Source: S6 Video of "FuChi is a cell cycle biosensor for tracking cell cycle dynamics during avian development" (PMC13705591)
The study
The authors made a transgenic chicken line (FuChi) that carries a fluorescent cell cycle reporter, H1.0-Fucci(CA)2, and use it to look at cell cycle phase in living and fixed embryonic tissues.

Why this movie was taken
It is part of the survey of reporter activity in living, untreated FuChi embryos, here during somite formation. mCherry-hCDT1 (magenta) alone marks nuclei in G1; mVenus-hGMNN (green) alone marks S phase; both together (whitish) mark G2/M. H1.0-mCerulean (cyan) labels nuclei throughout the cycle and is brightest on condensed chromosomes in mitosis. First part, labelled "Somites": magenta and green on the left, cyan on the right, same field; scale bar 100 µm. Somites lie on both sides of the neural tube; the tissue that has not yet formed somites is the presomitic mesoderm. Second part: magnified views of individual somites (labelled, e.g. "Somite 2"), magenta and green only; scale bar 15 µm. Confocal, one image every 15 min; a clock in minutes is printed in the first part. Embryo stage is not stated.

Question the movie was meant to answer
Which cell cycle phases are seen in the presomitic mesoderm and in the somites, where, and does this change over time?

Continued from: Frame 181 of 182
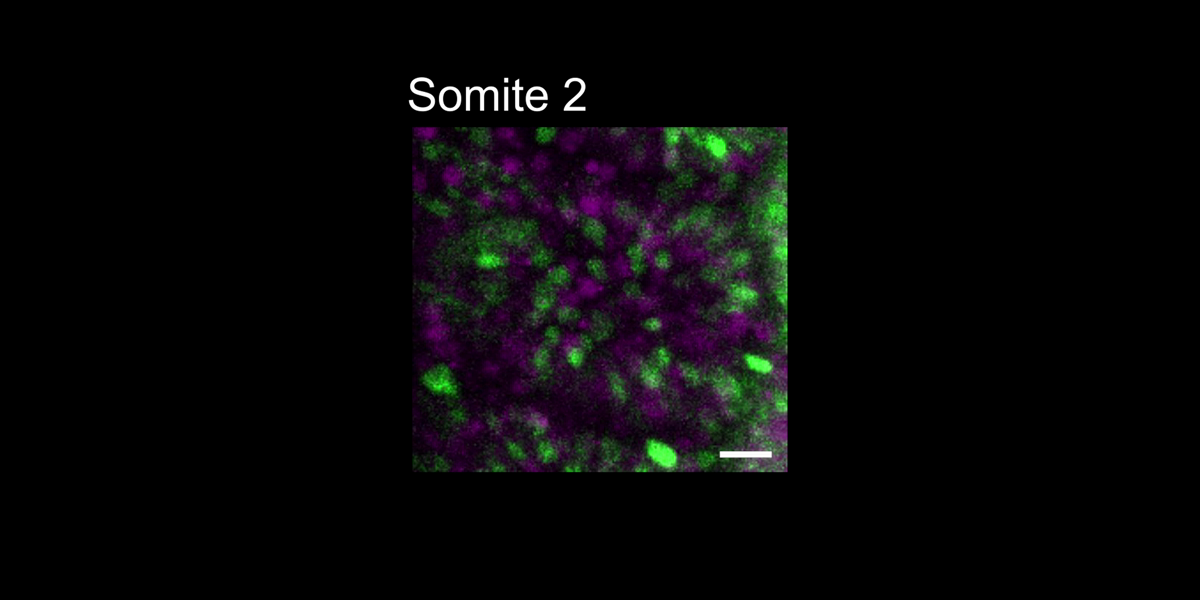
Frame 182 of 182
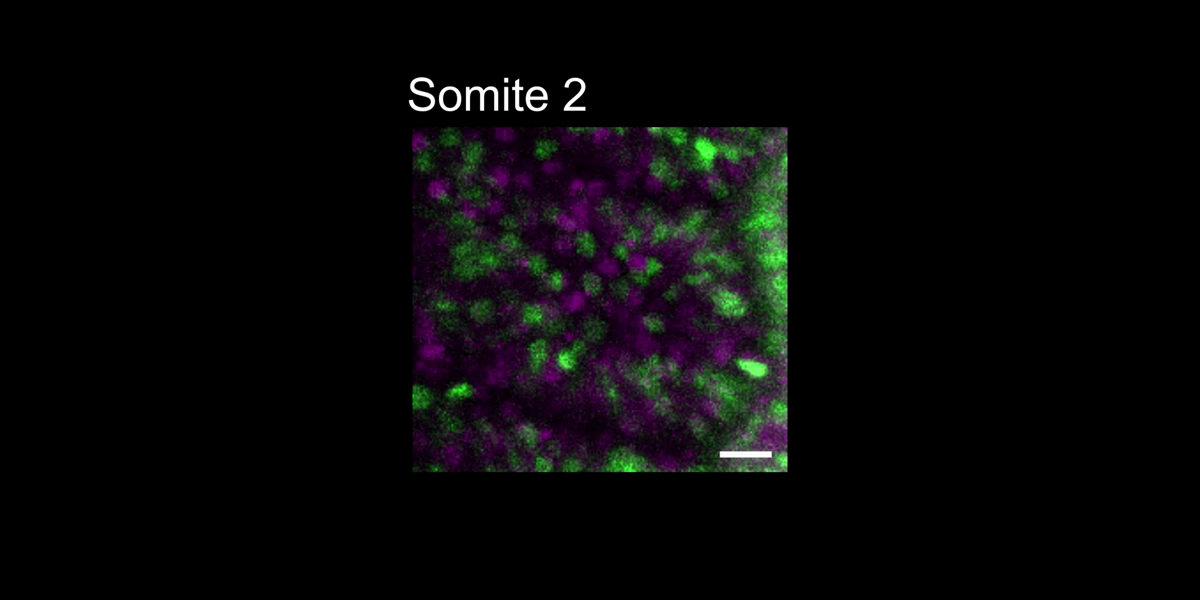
The somite itself barely changes in this last step, probably 15 min. Several S-phase and G1 nuclei near the centre can be matched to the previous image, each keeping its phase and roughly its place, as expected when phases last hours. The nucleus-poor strips along two sides of the block also persist, so the outline is stable though still incomplete.

The very bright mVenus nuclei around the margin behave differently. Two remain with small shifts. One had been creeping along the margin by several micrometres per image for over an hour, and a dimmer nucleus now lies further along that path, so it is probably leaving the imaged plane or view. Another, inside the wall, is no longer bright. Division is an unlikely cause, because S-phase cells should first regain mCherry in G2. Steady movement along the somite surface fits migratory cells, but does not identify them.

Overall, G1, S and G2/M occur both before and after segmentation. Their balance shifts locally over hours, and both followed somites still hold all phases once formed, so no single phase marks somite formation.

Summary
Presomitic mesoderm cells keep cycling while groups of them become epithelial somites. From other work, a segmentation clock and signalling gradients set the boundaries. Here, blocks separated roughly every 75–90 min on both sides of the neural tube during the first 690 min. They rounded up, clefts opened, and nuclei formed radial walls around nucleus-poor cores. By 960 min the segmentation front had left view, and sparse head-ward nuclei suggested sclerotome dispersal or a different depth.

The close-ups follow the same transition. Somite 1 is a block of the wide view, seen again from 0 min at 15 min per image. It was bounded by clefts at about two and a half hours and a radial rosette by nearly three. Its mVenus-rich medial edge became mCherry-rich over the same time, leaving walls of mixed phases with many G1 nuclei. Somite 2 is probably another recording; its times assume 15 min per image. It began rich in S phase, and S-phase nuclei thinned out inside before visible segmentation. They later reappeared while radial order and partial gaps developed. No nucleus was tracked through a whole cycle, and focal depth changed.

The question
The movie answers this partly. G1, S and G2/M nuclei all occur in presomitic mesoderm and somites, without a synchronised wave at the segmentation front (frames 1–65). S phase is abundant in early presomitic mesoderm (frame 1 and the start of Somite 2), while G1 is often common inside blocks and in walls (frames 66, 89, 135).

The balance does change over hours, but not in one direction. In the wide view, mVenus relative to mCherry falls by about half along the presomitic mesoderm by 345 min and largely recovers by 690 min, while the neural tube changes little. Somite 1 moves toward G1 as it forms, whereas Somite 2 loses and then regains S-phase nuclei (frames 112–182). Their final G1 shares cannot be compared, because the close-ups show mVenus at different brightness. Two somites, no full counts, blurring and changing focus leave exact proportions, phase lengths and any consistent spatial pattern unresolved.

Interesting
1. Both followed blocks briefly had G1 nuclei inside and S-phase nuclei toward an edge before becoming clear epithelia (frames 66, 135–158). In chick, medial cells epithelialise first around a mesenchymal core (PMC2759537), so this could be a distinct core population, or early interkinetic nuclear migration. Confidence is low to moderate, because basal G1 nuclei also appear. Sparse membrane labelling and three-dimensional tracking would test it.

2. In the midline, G1 nuclei crowd the middle, with mVenus stronger at the neural tube's outer edges (frame 1). The pattern is clear, its cause open: neural nuclei may move with the cycle, or the strip may be notochord or floor plate, since the notochord is G1-rich in a younger embryo of this line. Transverse sections with a notochord marker, an EdU pulse and phospho-histone H3 would test it.

3. Small bright nuclei gather in clefts and around somites (frame 65), and large mVenus-bright nuclei appear beside Somite 2, one creeping along its margin (frames 176–182). They could be endothelial precursors, neural crest or, for one long-lasting bright nucleus in a cleft, a dying cell. Their presence is fairly certain, their identity is not. Lineage markers, cleaved caspase-3 staining and faster volumetric imaging would distinguish these.

